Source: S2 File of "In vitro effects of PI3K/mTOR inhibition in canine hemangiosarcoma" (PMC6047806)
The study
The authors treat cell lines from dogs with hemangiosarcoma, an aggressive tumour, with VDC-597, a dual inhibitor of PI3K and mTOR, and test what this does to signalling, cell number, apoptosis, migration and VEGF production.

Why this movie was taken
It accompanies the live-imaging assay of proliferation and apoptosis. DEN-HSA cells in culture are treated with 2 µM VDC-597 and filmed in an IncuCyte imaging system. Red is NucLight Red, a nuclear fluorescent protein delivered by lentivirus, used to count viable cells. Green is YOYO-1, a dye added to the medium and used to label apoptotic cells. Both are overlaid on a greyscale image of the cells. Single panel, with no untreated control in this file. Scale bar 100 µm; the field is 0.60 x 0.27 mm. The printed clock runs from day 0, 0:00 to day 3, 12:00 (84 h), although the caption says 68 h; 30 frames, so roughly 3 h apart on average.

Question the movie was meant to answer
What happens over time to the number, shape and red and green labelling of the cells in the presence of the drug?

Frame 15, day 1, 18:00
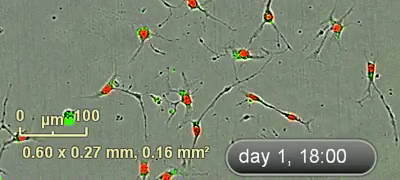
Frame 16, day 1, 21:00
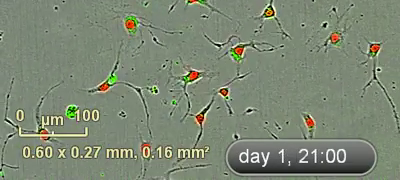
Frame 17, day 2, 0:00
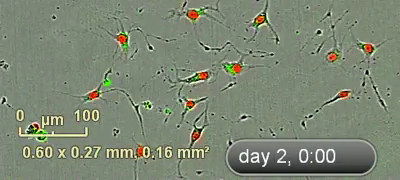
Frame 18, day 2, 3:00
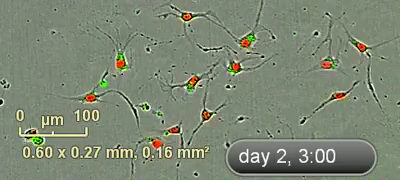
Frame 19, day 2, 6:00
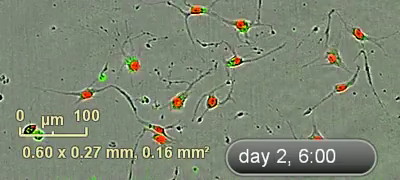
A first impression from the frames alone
A living cell's clear vacuole fills with YOYO-1-channel signal, moves away from the nucleus and is left on the dish. Seen: the cell keeps one vacuole after others clear. By frame 16 that site is bright in the YOYO-1 channel beside an intact red nucleus. It lies about 30 µm from the nucleus by frame 17, loses its visible link by frame 21 and remains in nearly the same place to frame 29. The parent crawls on alive until it nearly leaves the field. Inference: this could be shedding of a large load-bearing compartment, like the exophers or large vesicles described in other cells, or simply cytoplasm torn off at a stuck rear. The label may be ingested DNA, concentrated dye or autofluorescence.

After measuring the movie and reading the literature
Living tumour cell leaves behind a dye-positive fragment
In one event, a drug-treated dog tumour cell crawled away alive from a roughly 10 µm piece with no red nucleus that had lit up with a "dead cell" dye while still touching it; what the piece is, and why it lit up, cannot be told from this film.

First, the limits. This is one event in one cell, with no vehicle film, no membrane marker and 3 h steps. What the body is, why it took the dye and whether the drug matters cannot be tested here.

DEN-HSA cells in VDC-597 fill with clear vacuoles during the first day; bright vacuole cores fall from 25 at frame 9 to 3 at frame 12. Later, one cell at the left leaves a green body behind.

What is seen holds up. At frame 16 a body beside an intact red nucleus becomes bright in the YOYO-1 channel in one step (980 to 6356). It contains no red. After jitter correction it stays put while the nucleus goes from 18 to 160 µm away. A thread joins them in frames 17-20 and is not seen at frame 21. The parent's nucleus stays red and its own green does not rise lastingly; it is followed to frame 28, 36 h later.

The "clear vacuole that fills" does not hold. In frames 11-15 the body is grey or dark with a bright rim, partly outside the outline, and carries a process stub at frame 16.

A systematic search gave 14 flags, of which 8 are one-step onsets in nucleus-free bodies; only the target lit against a living nucleus. One other is the target's own tip, one is a mid-field process remnant, and four of the remaining five specks cluster near one dying cell. Against a general rule, at least eight isolated dark remnants are unlabelled in the last frame. So left-behind material can light up abruptly, but much of it is dark at the end.

I favour a piece of the cell's rear that lost membrane integrity and was torn off (about 50%). The jump matches that of a dying cell. The main rival, debris that stuck or was engulfed and then left (about 32%), is not excluded: similar particles touch these cells earlier. Shedding of a loaded vacuole (about 10%) has no direct support.

The source text and figures examined (3, 5 and 6) treat green as apoptotic cells and do not mention fragments. The nearest paper opened describes blebbisomes, nucleus-free pieces about 10 µm wide left in one retraction event with a nanotube that breaks. What remains new is only that this piece was dye-positive before its tether went. If it is cell material, some YOYO-1 objects are fragments of living cells; how often was not measured.

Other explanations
1. Debris or an apoptotic body that stuck to, or was engulfed by, the cell, then leaked and was left: about 32%. FOR: dark haloed particles touch cells here in frames 5-9; the frame-11 body is haloed and partly outside the outline; a green debris cluster lies at the end of this cell's tail in frames 12-16. AGAINST: not bright until frame 16; joined to a stub and a thread. This is the first reader's own refutation case and is not excluded.
2. Shedding of a loaded endolysosomal vacuole (exopher-like): about 10%. FOR: the cell had vacuoles to frame 10. AGAINST: no lucent vacuole is seen filling; lucent vacuole cores across the field fall from 25 (frame 9) to 3 (frame 12), with no nucleus-free onset verified in frames 9-12, so vacuoles usually go without such shedding.
3. Free DNA sticking to the surface of a remnant: about 4%. FOR: specks light in a cluster near a dying cell at frames 26-27. AGAINST: no such cell touches the target at frame 16.
4. Autofluorescence, drug fluorescence or concentrated dye: about 3%. FOR: dim perinuclear green is common in living cells. AGAINST: about 6-fold one-frame jump.
5. Small dead neighbour: about 1%; no red nucleus is lost at the site.
Overlay misregistration is excluded: the green follows the phase body for 14 frames.

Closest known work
PMC11906356 (opened in passages), blebbisomes, nearest: large nucleus-free pieces (average 10 µm, up to 20 µm) left by living migrating cells in one retraction event, joined by a membrane nanotube that is then severed. Same: size, lack of nucleus, tether, left behind. Different: those bleb actively and contain working organelles; here the piece is YOYO-1-positive before the tether goes and does not move. Left as new: only that difference, seen once.
PMC9023195 and PMC9786993 (opened in passages), migrasome reviews: left on retraction fibres, can rupture or leak; 0.5-3 µm, much smaller.
PMC12736009 (opened in passages): a PI3K/mTOR inhibitor causing reversible vacuoles; no shedding in the passages read.
PMC10366101 and PMC11386954, exophers in C. elegans (search abstracts only): loaded large extrusions; loading is not shown here.
PMC13500832, pictilisib and methuosis (abstract only): vacuoles, not shedding.
PMC3430864, non-lytic expulsion from macrophages (abstract only): different cell and cargo.

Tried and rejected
Clear vacuole: core not lucent in frames 11-15. Body moving: static after registration, the cell moves. Parent dying: red and green steady. My first claim that left-behind material generally lights up: narrowed, because eight remnants are unlabelled at frame 29 and four of five lit specks cluster near one dying cell. Detector check: it finds the obvious death at frame 24 but misses the frame-8 grey body (a check against). Late part of the early-ghost series is contaminated by neighbours and not used. Searches for YOYO-1 on fragments, shed anucleate fragments and vacuole shedding under lipid-kinase inhibition gave nothing closer by title and opening.

